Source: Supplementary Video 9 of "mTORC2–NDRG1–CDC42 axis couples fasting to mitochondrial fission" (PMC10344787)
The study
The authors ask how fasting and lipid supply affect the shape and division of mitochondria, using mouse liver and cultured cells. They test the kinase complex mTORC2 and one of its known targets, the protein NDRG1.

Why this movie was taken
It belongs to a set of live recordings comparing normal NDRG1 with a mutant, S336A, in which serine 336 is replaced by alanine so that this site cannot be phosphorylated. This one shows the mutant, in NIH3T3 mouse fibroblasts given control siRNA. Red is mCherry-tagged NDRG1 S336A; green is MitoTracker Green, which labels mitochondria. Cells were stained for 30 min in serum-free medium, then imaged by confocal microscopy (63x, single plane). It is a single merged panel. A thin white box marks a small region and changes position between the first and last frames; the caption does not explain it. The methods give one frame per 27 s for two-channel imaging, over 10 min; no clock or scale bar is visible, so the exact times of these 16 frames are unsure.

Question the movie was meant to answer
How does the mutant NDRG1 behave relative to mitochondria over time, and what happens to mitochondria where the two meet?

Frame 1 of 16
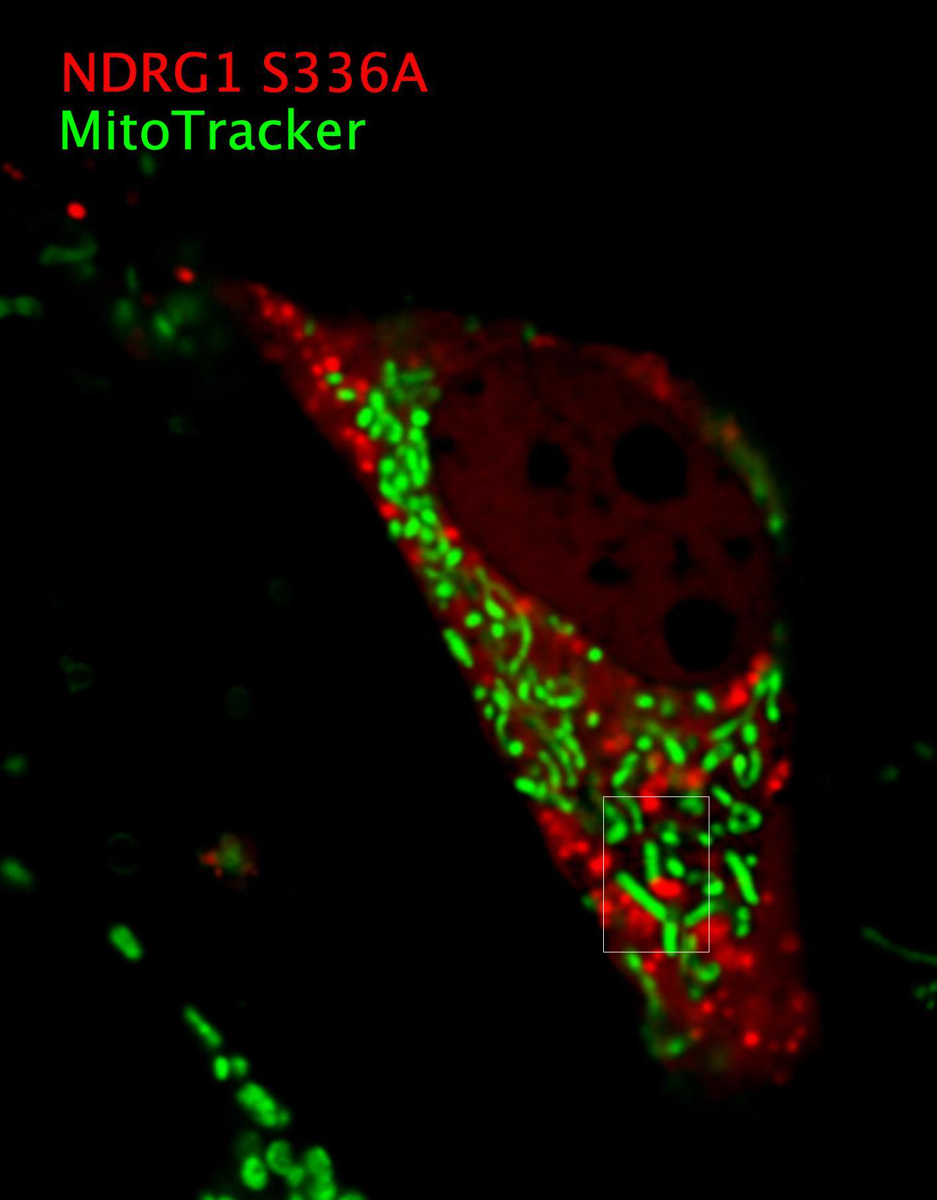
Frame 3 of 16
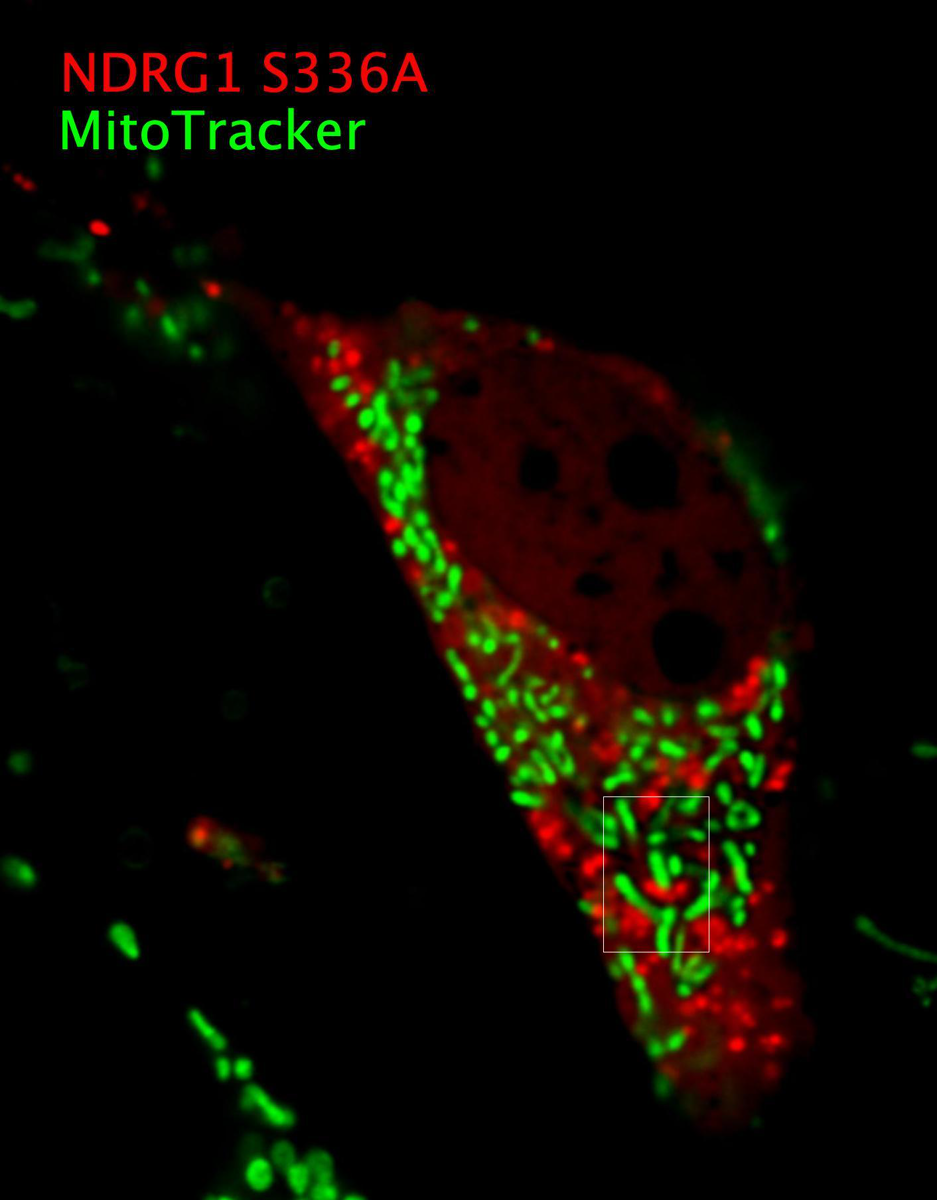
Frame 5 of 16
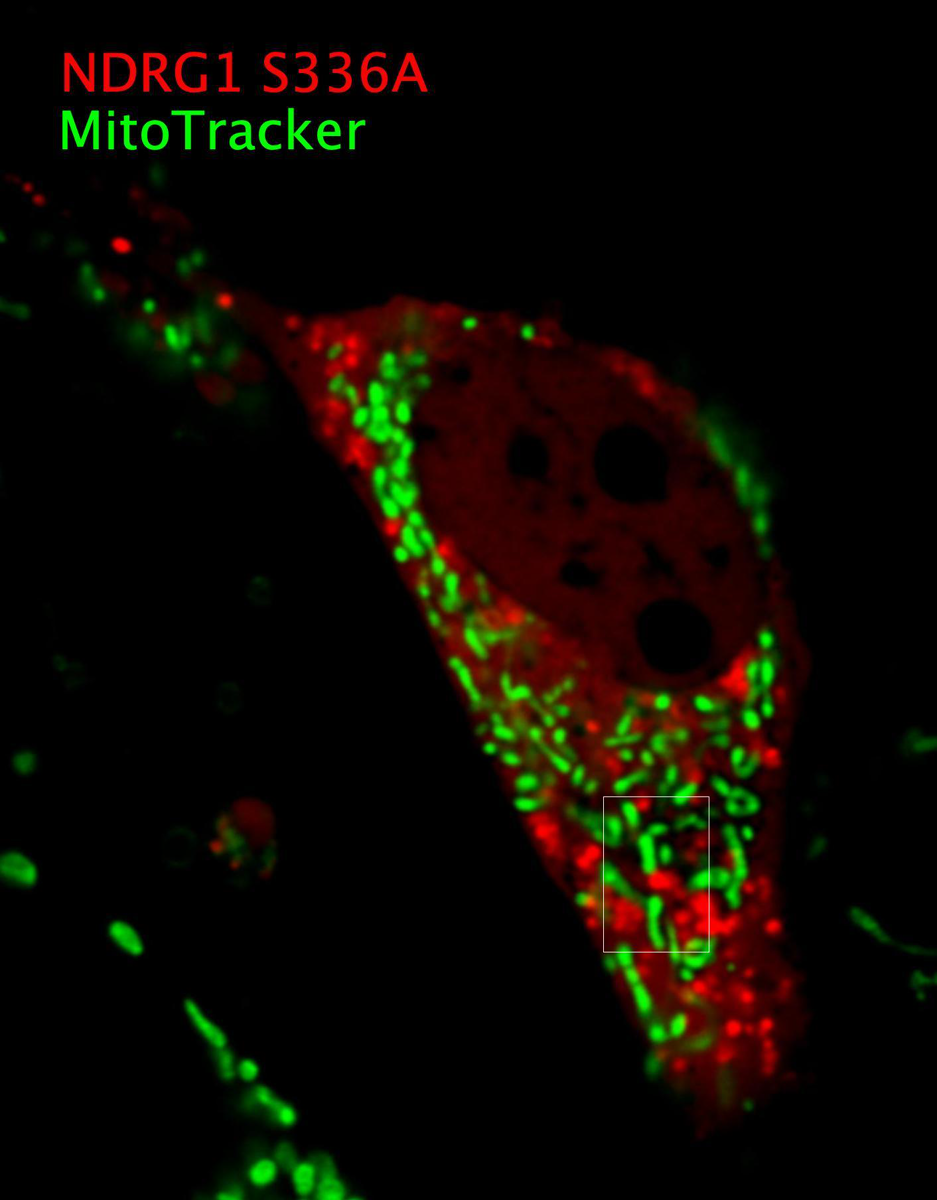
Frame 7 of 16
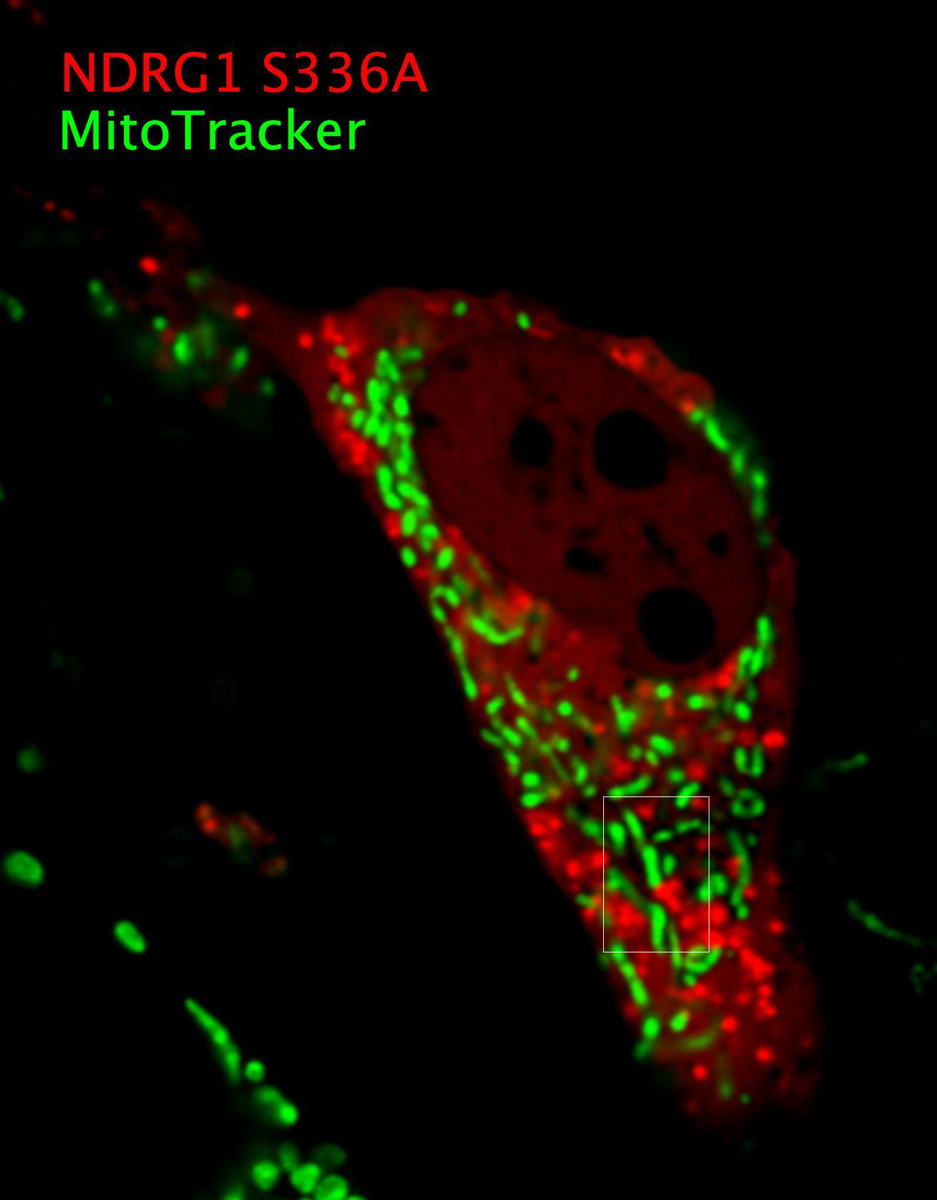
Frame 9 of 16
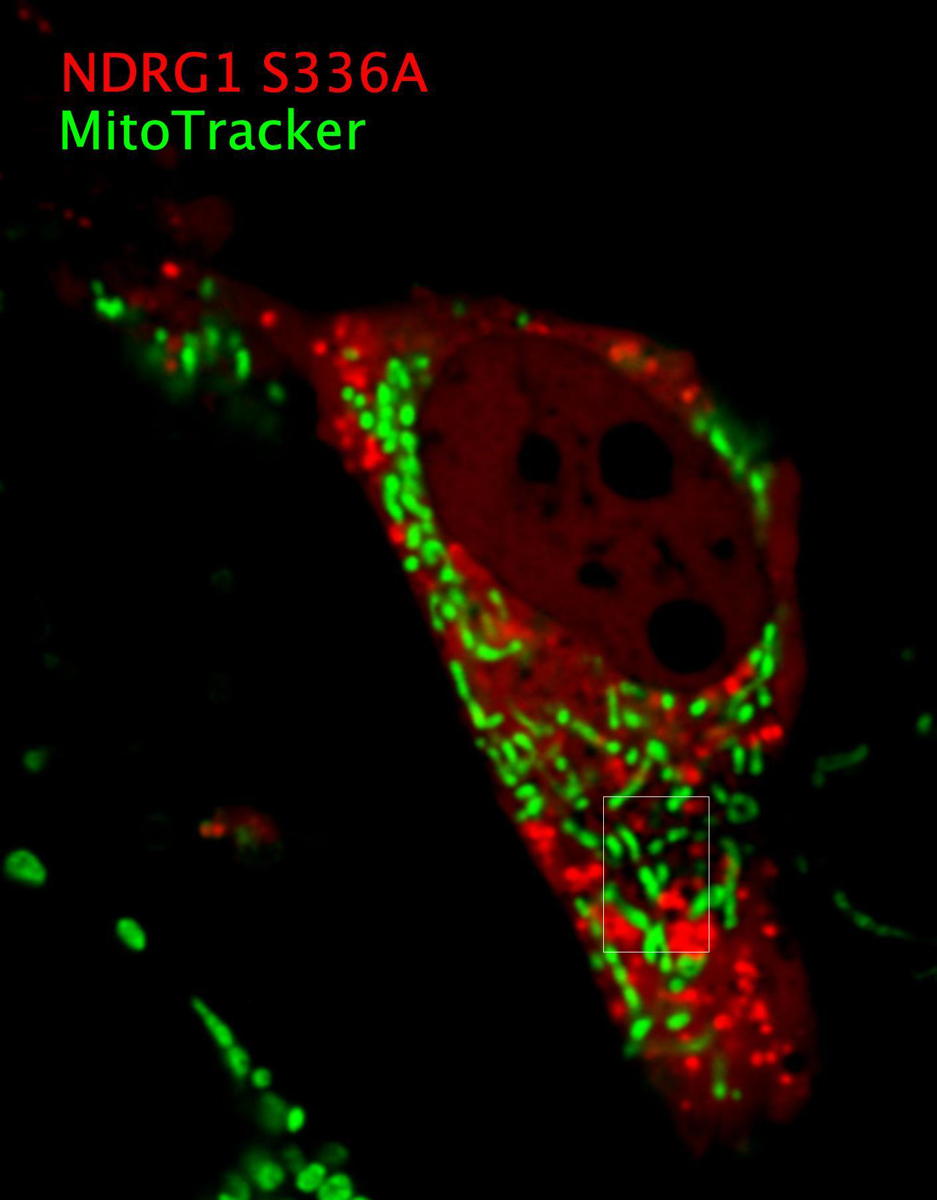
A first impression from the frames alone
A Y-shaped mitochondrial junction cradling the NDRG1 body may lose its arms one after the other, right arm first. Frames: in frames 1-3 three segments converge below the large NDRG1 body and look like a Y with NDRG1 in its crotch. Around frames 4-6 the right arm becomes distinct from the stem and then dims or moves off, while NDRG1 puncta occupy the space between them. The left arm fades after frame 11, leaving the stem as a rod by frame 16. The earlier notes followed only the left arm, so they may have missed a candidate separation at a contact. Established: branch points can divide, and NDRG1 contact is the subject of this study. Inference: either slow or incomplete division still happens with S336A, or the arms only abutted and then tilted out of the plane. A real cut would weaken the reading that no division occurs at mutant contacts.

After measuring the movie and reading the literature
Apparent Y-shaped mitochondrion: no division shown
In the one cell filmed, three mitochondrial segments beside a mutant NDRG1 body look like a Y losing its arms, but the right arm was already largely separate at the start and the left arm most likely slid out of the imaged plane, so no division is shown.

What could not be done comes first: only z-stacks or photoactivated matrix GFP could show whether these segments were one mitochondrion, and this is a single-plane movie of one cell. The count is 1 candidate Y in 1 cell.

The first reader suspected that a Y-shaped mitochondrion under a large NDRG1-S336A body lost its right arm and then its left, which would weaken the paper's reading that mutant contacts do not divide mitochondria. The segments are there, but a division is not shown.

I measured the brightness of the best path linking two segments, relative to the dimmer one. It finds 2 of 2 published divisions: wild type falls from 0.94 to 0.05 over six frames and siDnm1l from 0.90 to 0.02 in one. In this cell, 5 clearly joined pairs give 0.58-1.0 and 5 clearly separate ones 0.00-0.26. The right arm starts at only 0.29, 0.32 and 0.17 before the open gap in frame 4, so it was most likely a neighbour that moved off. It stays bright as it goes. The first two values lie slightly above the separate range, so a thin link is not excluded.

The left arm goes from brightness 249 to 74, back to 188, then to 22 in frames 1, 6, 10 and 16, while the stem stays at 215-254; in the last five frames it widens and fades smoothly from the stem with no gap. Tilting out of the plane fits best. Three results go against that: the first dimming shows no widening; nearby structures do not share the recovery, so the tilt must be local; and a dip at the stem in frame 1 leaves even the original join uncertain. A cut hidden by blur or a local loss of dye remains possible.

Fig. 5a uses this very box for the first seven frames but follows the upper rod and leaves the lower segments unmarked. Figs. 3 and 6 and Extended Data Fig. 8 show other conditions or ER. Separation of branched mitochondria is already published, with the 3D and photoactivation checks missing here (PMC3359327).

Verdict: geometry seen; sequential loss by division not supported; cause and any NDRG1 role untested. It neither weakens nor strengthens the paper's claim.

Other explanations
A. Real cut of right arm from stem between f1 and f4 (about 5%): for, 0.29-0.32 goes to 0.01; against, deep valley from the start.
B. Right arm was linked by a dim bridge to the thin tubule beside the stem, broken by f4 (about 5%): for, 0.24, 0.50, 0.23, 0.01 in f1-4, plateau near 60 in f2; against, 1 frame only, overlap or blur fits.
C. Real cut of left arm after f11 (about 4%): for, it disappears; against, earlier dim-and-recover cycle, late broadening, smooth gradient with no gap. A cut hidden in blur cannot be excluded.
D. Local change in dye or membrane potential along the left arm, in plane (about 5%): for, f4-8 dimming without broadening and no matching recovery in neighbours; against, late broadening.
E. Bleaching or display scaling alone (under 1%): against, stem stays 215-254.
Separate candidate, not part of the claim: right arm becomes two round bodies at f12 (0.83 to 0.36), but 0.73 again in f14, then 0.30 in f15 and 0.68 in f16; overlap and division both fit.

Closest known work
PMC10344787 (source, opened): same cell and box; reports long contacts without fission; does not discuss the lower Y.
PMC3359327 (opened in passages; nearest outside result): a branched mitochondrion separating and re-fusing in HeLa cells, with identification compared against photoactivated GFP and 3D reconstruction. Same: branch separation is known. Differs: no NDRG1, and it had the checks missing here.
PMC3986258 (opened in passages): number of branch points correlates with fission in U2OS cells; thin periphery chosen to limit z overlap.
PMC10184899 (opened in passages): 4D network tracking; conventional imaging judged inadequate for full 4D dynamics.
PMC10052876 (opened in passages): SLC25A46 foci at branch points and fission/fusion sites in fibroblasts.
Left as new: nothing established; only an unmarked, ambiguous arrangement in a published panel.

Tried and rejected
Left-arm fade as a cut: not supported (recovery f9-11, late broadening, no gap). Right arm dimming: it stays bright in f4-11. Measure blind to division: rejected by 2 of 2 published divisions. Sensitivity to point placement: jitter leaves the right-arm result but makes left-arm ratios loose, for example 0.43-1.0 in f6. Whole-cell focus shift as cause of the left-arm recovery: rejected, neighbours do not recover. Call-23 neighbour pairs mix joined and unjoined points, so they were replaced by the eye-chosen references in a check (small, not blind). Left ratios near 1 in f12-16 were dropped as evidence, since a dim arm gives that value by itself.

